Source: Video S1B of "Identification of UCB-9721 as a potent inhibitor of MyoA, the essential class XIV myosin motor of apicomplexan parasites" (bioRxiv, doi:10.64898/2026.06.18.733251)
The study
The authors study small molecules that may act on TgMyoA, the unconventional class XIV myosin motor used by the parasite T. gondii for gliding motility. They test a compound called UCB-9721 on purified motor and on parasites.

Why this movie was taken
It is an in vitro motility assay with purified proteins; there are no cells or parasites in the field. Recombinant wild-type TgMyoA is adsorbed to a glass surface, and fluorescently labelled actin filaments (bright rods and dots on a dark background) lie on top, where working motors can propel them. This recording was made in the presence of 5 µM UCB-9721; the companion movie, Video S1A, has vehicle (DMSO) only. Single panel, 640 by 480 pixels, greyscale. The file has 450 frames, of which about 150 are distinct, so many are repeats. No clock or scale bar is visible in the frames supplied, and the frame interval and pixel size are not stated.

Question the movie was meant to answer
How do actin filaments behave on a TgMyoA-coated surface when UCB-9721 is present?

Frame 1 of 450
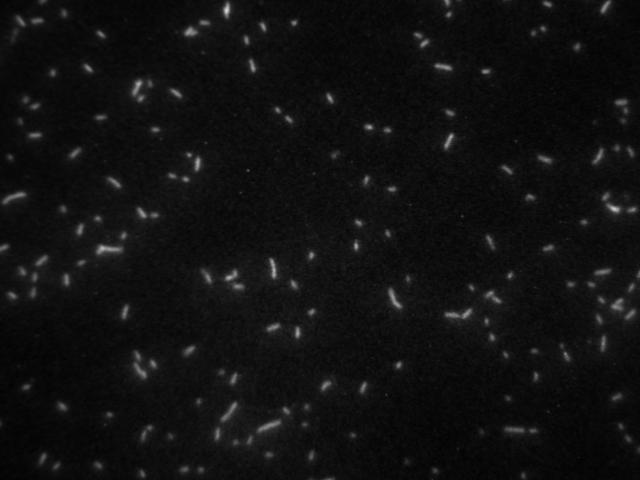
This is the parasite's gliding motor reduced to its essentials: TgMyoA fixed to glass, with labelled actin filaments lying on it. In the parasite, MyoA is anchored beneath the plasma membrane and drives actin rearward; because that actin is coupled to surface adhesins, the cell moves forward. Here the geometry is inverted, so many immobilised motors, each binding actin briefly, hydrolysing ATP and swinging its lever arm, should together slide a filament along its own axis. Actin polarity sets each filament's direction, so neighbours can travel different ways. The test is whether 5 µM UCB-9721 alters this sliding.

At this moment the surface carries well over a hundred separate filaments, mostly short rods and dots with a few longer, gently bent ones. Most are sharp along their whole length, so they lie close to the surface, probably held by MyoA heads. They point in all directions, as expected if they landed at random without alignment by flow. The short lengths may reflect shearing during preparation or motor-driven breakage; one frame cannot say which. Nor can it distinguish gliding filaments from ones tethered by inactive or strongly bound heads, since both look alike in a still. Displacement along the filament axis will be the evidence for motor activity.

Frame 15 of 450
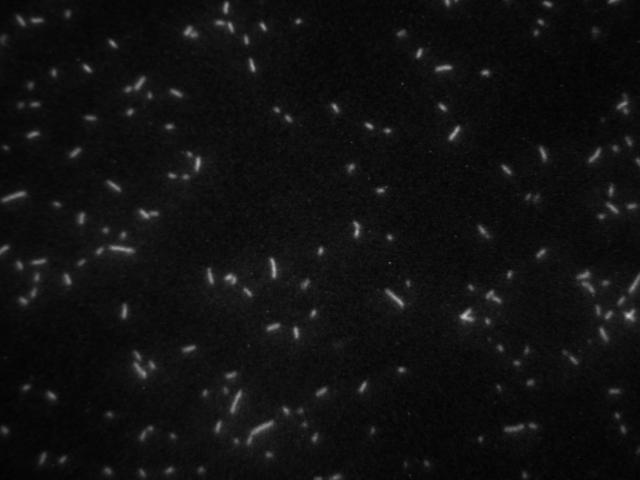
TgMyoA is still moving actin with 5 µM UCB-9721 present, but only some filaments travel. Several rods advance along their own axes by roughly one body length: one near the upper left slides down its own line, while one in the right half slides obliquely upward. Two roughly horizontal rods at the upper left slide away from each other, one leftward and one rightward, so stage drift or flow cannot explain this. Axial travel set by each filament's polarity is the signature of motor-driven gliding. At the top, one of two overlapping rods slides down clear of its partner, which stays put.

Of 128 filaments that could be followed, 55 moved more than about half a body length and another 55 barely shifted, including the long upright rod near the centre. These are probably held by inactive or strongly bound heads. A third group swivels: one short rod at the right swings back and forth with little net travel, as expected if a single attachment holds it while its free end diffuses.

The drug therefore has not abolished motility in this field, but it has probably weakened it. In the companion DMSO movie nearly every filament travels, about five times as far per frame.

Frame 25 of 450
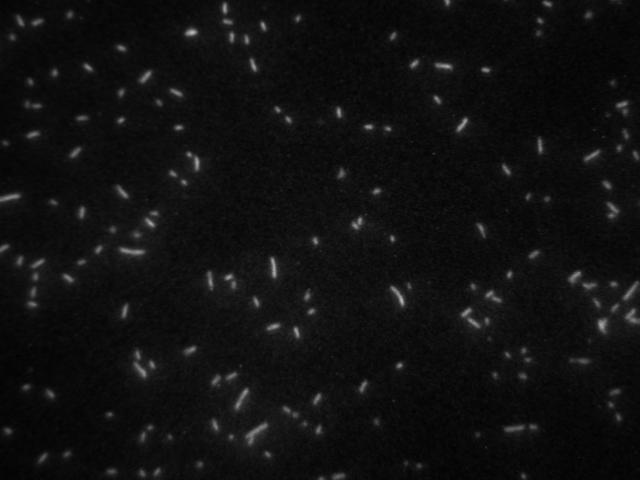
TgMyoA keeps sliding a subset of filaments with the drug present, and these continue in persistent directions, which favours motor drive over diffusion. The long rod left of centre and the oblique rod above it advance rightward along their axes, while the long filament at the far left edge slides the opposite way. In the upper right, the oblique rod noted earlier continues upward along its line.

Filaments also slide past and off one another: the crossed pair right of centre separates into two distinct rods, so an apparent change of shape there does not require severing.

The long filament just right of centre changes from straight to bowed, its lower end almost fixed while its upper end swings. Probably heads push part of it against a point held by a strongly bound or inactive head, though thermal bending remains possible. The upright rod near the centre and several others stay put, so the mixture of gliding and held filaments persists.

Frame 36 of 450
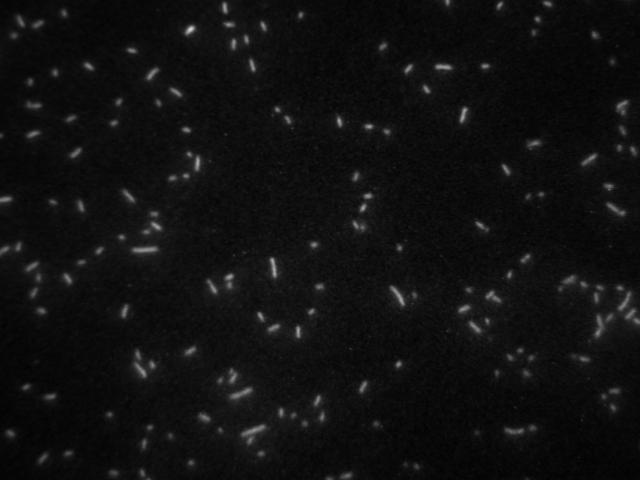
TgMyoA continues to slide part of the actin population with the drug present, while other filaments turn without going anywhere. The long rod left of centre advances about half its length rightward and straightens, the far-left filament keeps sliding off the edge, and the short oblique rod above the middle of the right half moves up-left along its axis. The upper-right oblique rod climbs while turning steeper, so its path curves.

Pivoting is clearest in two rods: the oblique one in the lower left swings towards horizontal, and the upright one in the upper right turns nearly a right angle, each around an almost fixed position. Probably one or very few heads hold each rod, leaving Brownian motion free to turn it. Weak or uneven motor pushing could contribute.

The bowed filament right of centre straightens without travelling, so its bend was elastic and reversible; this fits either transient motor loading or thermal bending. The upright rod near the centre remains held.

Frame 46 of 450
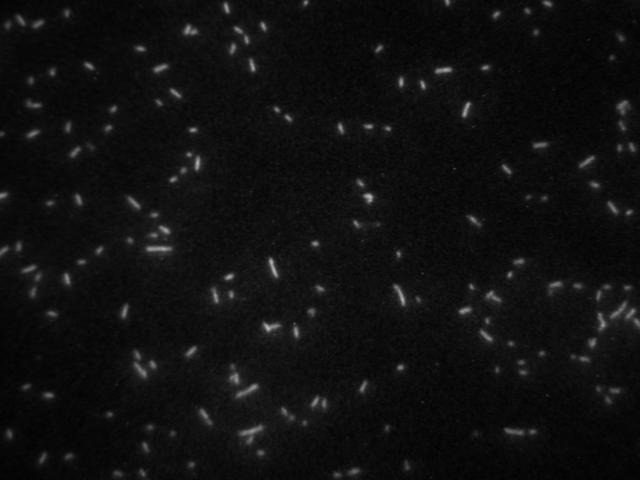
TgMyoA keeps translating part of the actin population in the drug, with no sign of a general stall. The long rod left of centre gains about another half body length rightward. The oblique rod above it slides down-right along its axis, while a similarly angled rod in the right half goes up-left. These opposed paths again fit polarity-directed gliding.

Below centre, one short filament slides along its line until it meets a nearly stationary neighbour, making a V: a collision on a shared motor surface rather than a filament bending. Near the right edge, one apparent rod becomes a shorter rod and a separate dot. This is not severing: the dot came up to the held rod from its far side before this interval, overlapped it, and now emerges still heading right, so one short filament has glided past another.

In the lower left, a compact filament swivels and then appears longer. It has not grown or unfurled; a separate dot slides up to its end and joins it in line. The upright central rod tilts without travelling and the filament right of centre bows again, so both remain restrained.

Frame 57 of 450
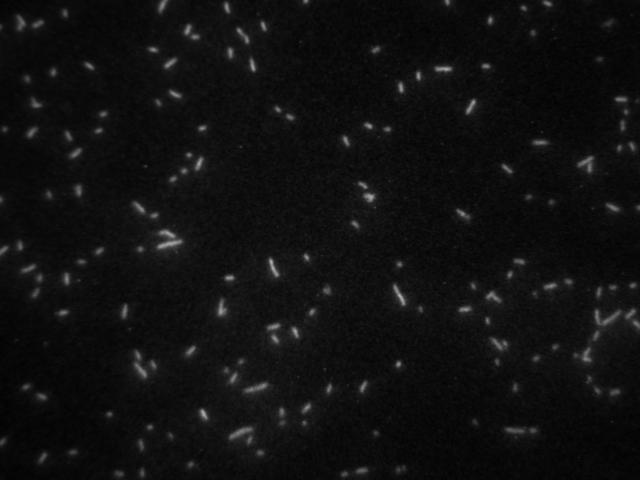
Collisions between filaments do not necessarily stop MyoA-driven travel in the drug. Below centre, the short filament that met its neighbour and formed a V passes across it and emerges on the far side as a separate rod, confirming two filaments rather than one bent one. Probably the heads beneath it keep pulling while it slides over or under the obstacle. Near the right edge, another short filament climbs into the oblique rod and makes a new V.

Polarity-directed gliding persists: below centre, two adjacent short rods part, one going up and the other down-left. The long rod left of centre advances by less than half its length and turns upward, so its heading is not fixed.

In the lower left, a dot leaves the end of a short rod and moves up-right. The dot had reached that rod from the left and overlapped it as the interval began, so this is a crossing filament coming clear rather than severing. A nearby rod, with a dot lying over its end, swivels through horizontal and back with little travel, consistent with a few holding heads. The upright central rod stays restrained.

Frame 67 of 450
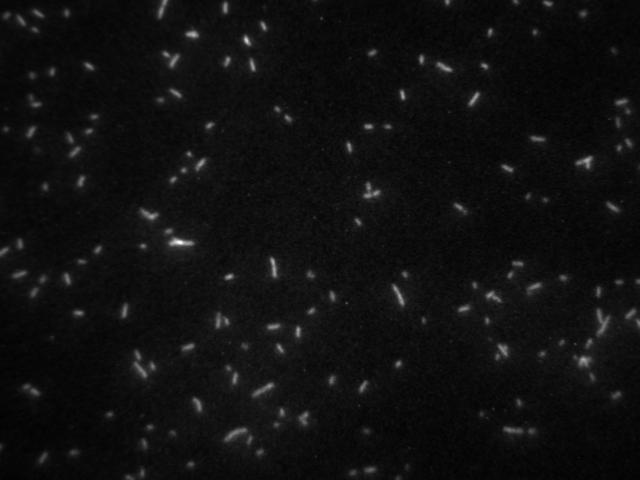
TgMyoA continues to drive polarity-directed gliding in the drug. In the upper right, two neighbouring upright rods part, one sliding up by about its own length and the other down by less. A short rod in the left half advances rightward by roughly a body length, while the upper-right oblique rod keeps climbing, though more slowly.

The long rod left of centre moves rightward again and returns to nearly horizontal, so its earlier upward turn was temporary, probably as its weakly held leading end wandered before new heads caught it. The curved filament above closes onto it, and the merged rod brightens: two filaments' label stacked together, not growth. A dot separates from the merging pair; it is not a severed tail, because it was already lying beside the curved filament as a separate short piece before they touched.

Below this, a bright-ended upright rod resolves into two filaments. At the lower right edge, an oblique rod reaches an upright neighbour, forms a V, then slides down-left and steepens past it, so this contact does not stop it either. The V formed higher up that edge stays closed. The upright central rod only tilts, and the bowed one right of centre stays in place; both remain held.

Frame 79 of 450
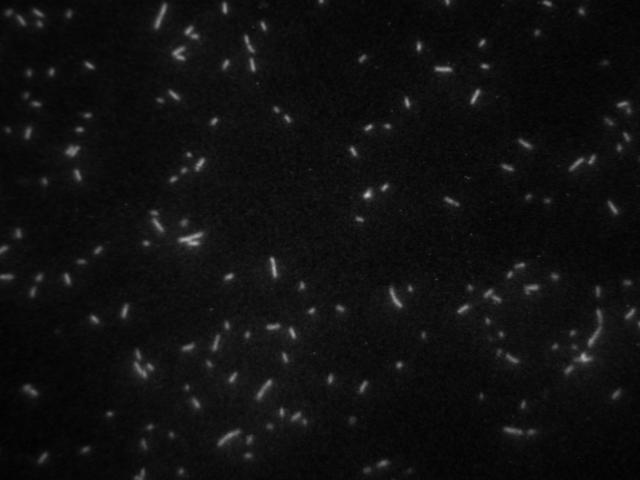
Filaments that TgMyoA stacked together are now coming apart, which settles several ambiguous shapes. The bright merged rod left of centre opens into a longer oblique filament and a shorter one beneath it, supporting the earlier reading of overlapped label rather than growth. The kinked rod above it and the T-shaped object near the right edge also each resolve into two rods, so neither needed severing.

Motor-driven travel continues in the drug. Below and left of centre, one of two touching rods slides downward by about its own length while its partner stays nearly put. At the far left a short rod advances leftward, and at the upper edge a long filament glides down into the field. Near the right edge, the oblique rod keeps moving down-left until only its rear end meets its neighbour, making the pair resemble one long bent filament.

The upright central rod stays held and the filament right of centre bows again in place. The oblique rod below centre steepens with little travel, probably pivoting on a few heads.

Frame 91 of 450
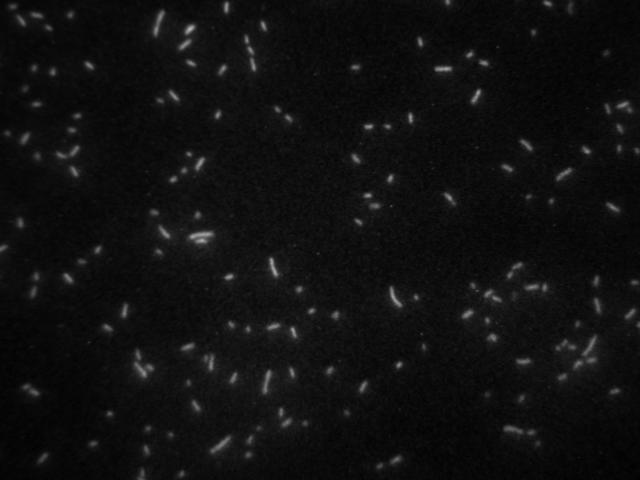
TgMyoA keeps pulling touching filaments apart in the drug, so contacts between filaments are still not traps. Near the right edge, the apparent long bent filament opens into an oblique rod moving down-left and an upright one moving up, confirming a touching pair. The V at upper left, the bright spot at the centre and the compact object at far left each open into two rods.

Elsewhere, a short rod below and left of centre slides down by about its own length, and the one at the far-left edge leaves the field. The stacked pair left of centre moves rightward together as its upper member bows, perhaps because heads push unevenly along it. The climbing rod in the upper right makes almost no progress, so an established glider can pause.

In the upper left, a gap appears in the upper rod of an end-to-end pair. This is parting rather than severing: a gliding filament had slid onto a short held one and is now coming clear of it, closing on the next held rod.

The oblique rod below centre pivots towards upright. The upright central rod and the bowed filament remain held.

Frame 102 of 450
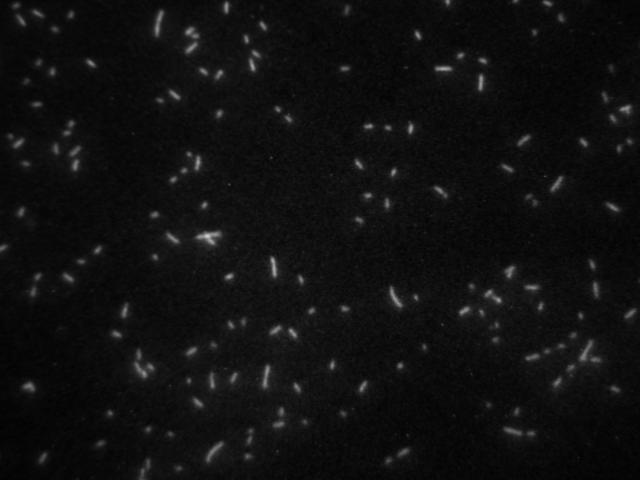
TgMyoA still slides nearby filaments in opposite directions in the drug. Below and left of centre, a dot overlapping a short upright rod leaves upward while the rod travels down by about its own length. A little to the right, another short rod slides down-right by a similar distance, and in the upper right the climbing rod gains most of a body length and turns upright.

The stacked pair left of centre advances only slightly. Its upper filament loses its bow and tilts, while the shorter one swings from parallel into a V and then an X. They are therefore not bundled: each probably follows its own set of heads. The straightening shows that the bow was elastic, though transient motor load and thermal bending both still fit.

In the right half, one rod swings nearly a right angle through horizontal with little net travel, as expected if one or a few heads hold it. The upright central rod and the bowed filament remain held, so the mixed population persists.

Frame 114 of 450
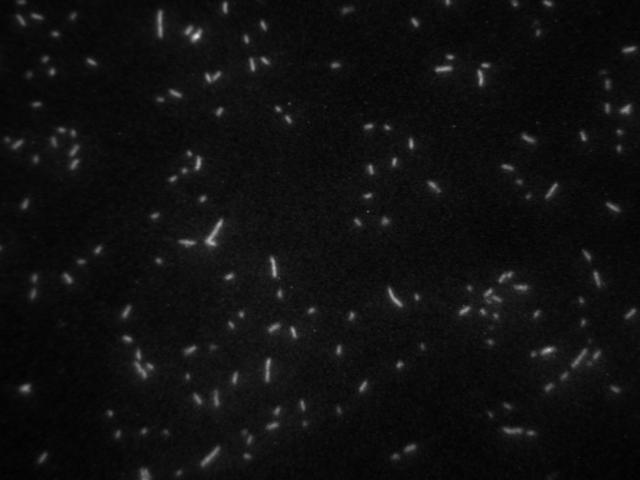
Some short filaments on this TgMyoA surface are only loosely attached in the drug. Right of the centre line, one short filament drops by more than a body length within about four frames, several times faster than its gliding neighbours, then stays put and swivels. Brief release and recapture by one or a few heads probably explains such a jump better than gliding, although the drop ran roughly along its axis.

Elsewhere sliding continues. Below and left of centre, the upright rod travels down by about another body length. At lower right, three roughly aligned filaments all creep down-left, perhaps sharing polarity; they could be pieces of one filament, but no break is seen.

The long filament of the stacked pair swings steadily from near-horizontal to steep, with little axial travel, while its lower end stays against its shorter partner. Steady one-way turning could reflect motors pushing its free part, though diffusion about a pivot remains possible. Behind it, a short rod advances rightward by about its own length. The upright central rod and the bowed filament remain held.

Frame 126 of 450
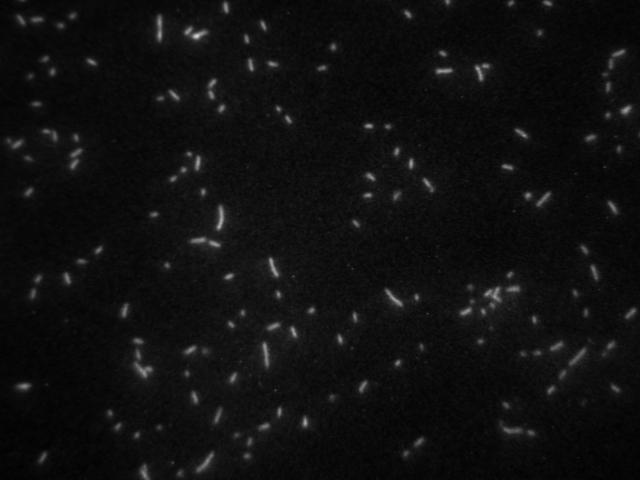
TgMyoA filaments can resume gliding after a pause in the drug. The upright rod below centre climbs by over half its length. It is the same rod that slid rightward early on and then pivoted with little travel. Perhaps a strongly bound head released it, or more active heads engaged.

The long filament of the stacked pair leaves its shorter partner and slides upward by about half its length, bowing as it turns upright. This supports motor force on it, though diffusion may have contributed to the earlier swing. Its partner barely moves, and the rod behind advances until the two lie nearly end to end.

Right of centre, two short upright rods pass side by side, one going down and one up. Nearby, the compact filament that dropped and swivelled before jumps back up-right by about two body lengths within roughly five frames, then swivels again. Such fast travel, turning and reversing, points to brief detachment and rebinding rather than gliding. At lower right, a bright rod resolves into a rod moving right and a dot moving left. The upright central rod only tilts, and the bowed filament stays held.

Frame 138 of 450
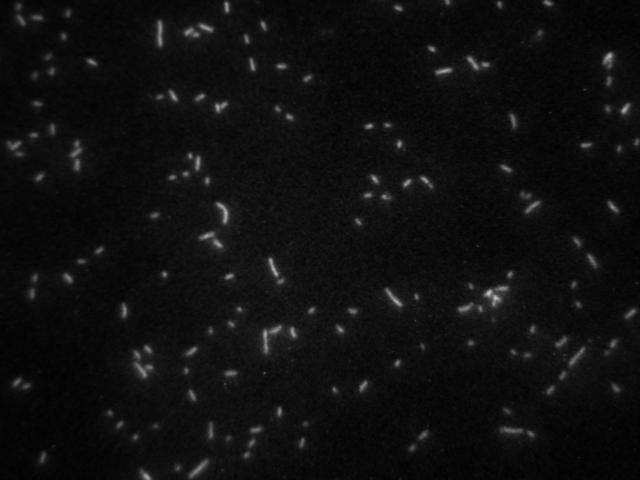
TgMyoA keeps loading the long filament that left the stacked pair. Its rear end creeps upward while its leading end hardly advances and curls left, making a hook. Probably heads push the rear against a hindered front, or new heads catch a wandering tip. Actin is stiff over several micrometres, so a bend this tight in a short filament favours motor force over thermal bending. The rod behind slides right and turns up past the shorter partner.

Right of centre, the short rod seen descending earlier travels steadily by more than its length, then turns beside a held neighbour. Below centre, the climbing rod reaches another filament and slows sharply; contact or a strongly bound head could be the brake. To its right, a bright spot resolves into a dot and a rod moving down, so it was overlapping label.

In the upper right, one rod swings abruptly upright while shifting slowly up-left, mostly off its original axis, suggesting loose attachment rather than clean gliding. The bowed filament stays held.

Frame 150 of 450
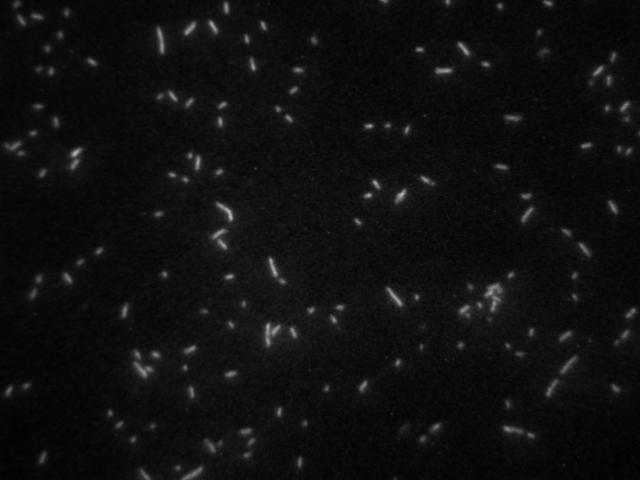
TgMyoA's sliding and plain thermal swivelling separate cleanly here. In the upper right, the rod that swung upright earlier tilts through horizontal, overshoots and turns back, with little travel. Such reversal favours Brownian rotation about one or a few holding heads. Below it, two neighbouring rods instead move steadily up-left along their axes by about a body length, as motors would drive them.

The hooked filament opens its bend as its rear end moves right while the curled end hardly shifts; stored elastic strain is probably relaxing. Below centre, the climbing rod that slowed at contact still creeps up by about a quarter of its length, and the filament it met swings steeper.

At lower right, the middle of the three aligned filaments catches the front one and looks joined to it, so common direction does not mean common speed. Right of centre, a faint, blurred filament appears, wanders and vanishes, probably unbound and diffusing above the surface.

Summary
TgMyoA heads fixed to glass bind actin, hydrolyse ATP and push each filament along its axis, in a direction set by filament polarity. With 5 µM UCB-9721 this sliding continued through frame 150, after which the file repeats, but weakly. About 42% of tracked ten-frame stretches showed travel, against 95% in the companion DMSO movie and 2% with the inactive R249A motor. Moving filaments covered about a fifth as far per frame as in DMSO; the authors report average speeds of 1.1 against 4.5 µm/s. The moving fraction stayed near 40% throughout, so there was no general stall or acceleration. From frame 1, filaments moved in independent directions, excluding flow or drift. The long rod left of centre, the climbing rod in the upper right and a long rod near the bottom each covered roughly three to six body lengths, the last two with pauses. The upright central rod and the bowed one stayed restrained, and some short rods only pivoted. Filaments crossed and separated (frames 15–102), so contacts were rarely traps, and several apparent breaks were filaments parting. A long filament hooked, then opened (126–150).

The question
Answered when compared with DMSO. With UCB-9721, fewer filaments move and those that do move more slowly, but motility is not abolished. Frames 1, 36, 79, 114 and 150 show this best: gliders advance, some with pauses, while the upright central rod keeps its place. Wild-type TgMyoA without compound normally moves about 92% of filaments at 4.6 µm/s, and a different inhibitor, KNX-002, also lowers both fraction and speed (PMC10185354). The per-frame comparison assumes the same frame interval and magnification, and each condition here is one field; the authors report dose-dependent loss of both speed and moving fraction. The movie cannot show which step of the motor cycle the compound blocks.

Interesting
1. Of 66 filaments followed almost throughout, 36 stayed at the same sites while others passed nearby. Almost nothing stays put in the DMSO field, so the drug is the likely cause; how it holds them is a guess. With 200 µM KNX-002, the related PfMyoA lost most surface-bound actin (PMC10261046), yet here filament number is close to the DMSO field's. UCB-9721 may leave heads bound, or too few active heads may remain to pull. Counting bound filaments across doses, in ATP and without crowding agent, would test this.

2. Gliding is intermittent. The upper-right climber paused (79–91) then resumed (91–102), and a rod below centre slid, pivoted, then climbed again. I am confident of both. Holding heads may come and go, or active heads may be sparse. Pause and run durations across doses would show whether the compound lengthens pauses.

3. The long filament's tight hook (frames 126–150) suggests motors pushing its rear against a hindered front, storing elastic strain. I am fairly sure of the bend, moderately of motor force. Measuring curvature with and without ATP, at several motor densities, would separate motor loading from thermal bending or a wandering tip.

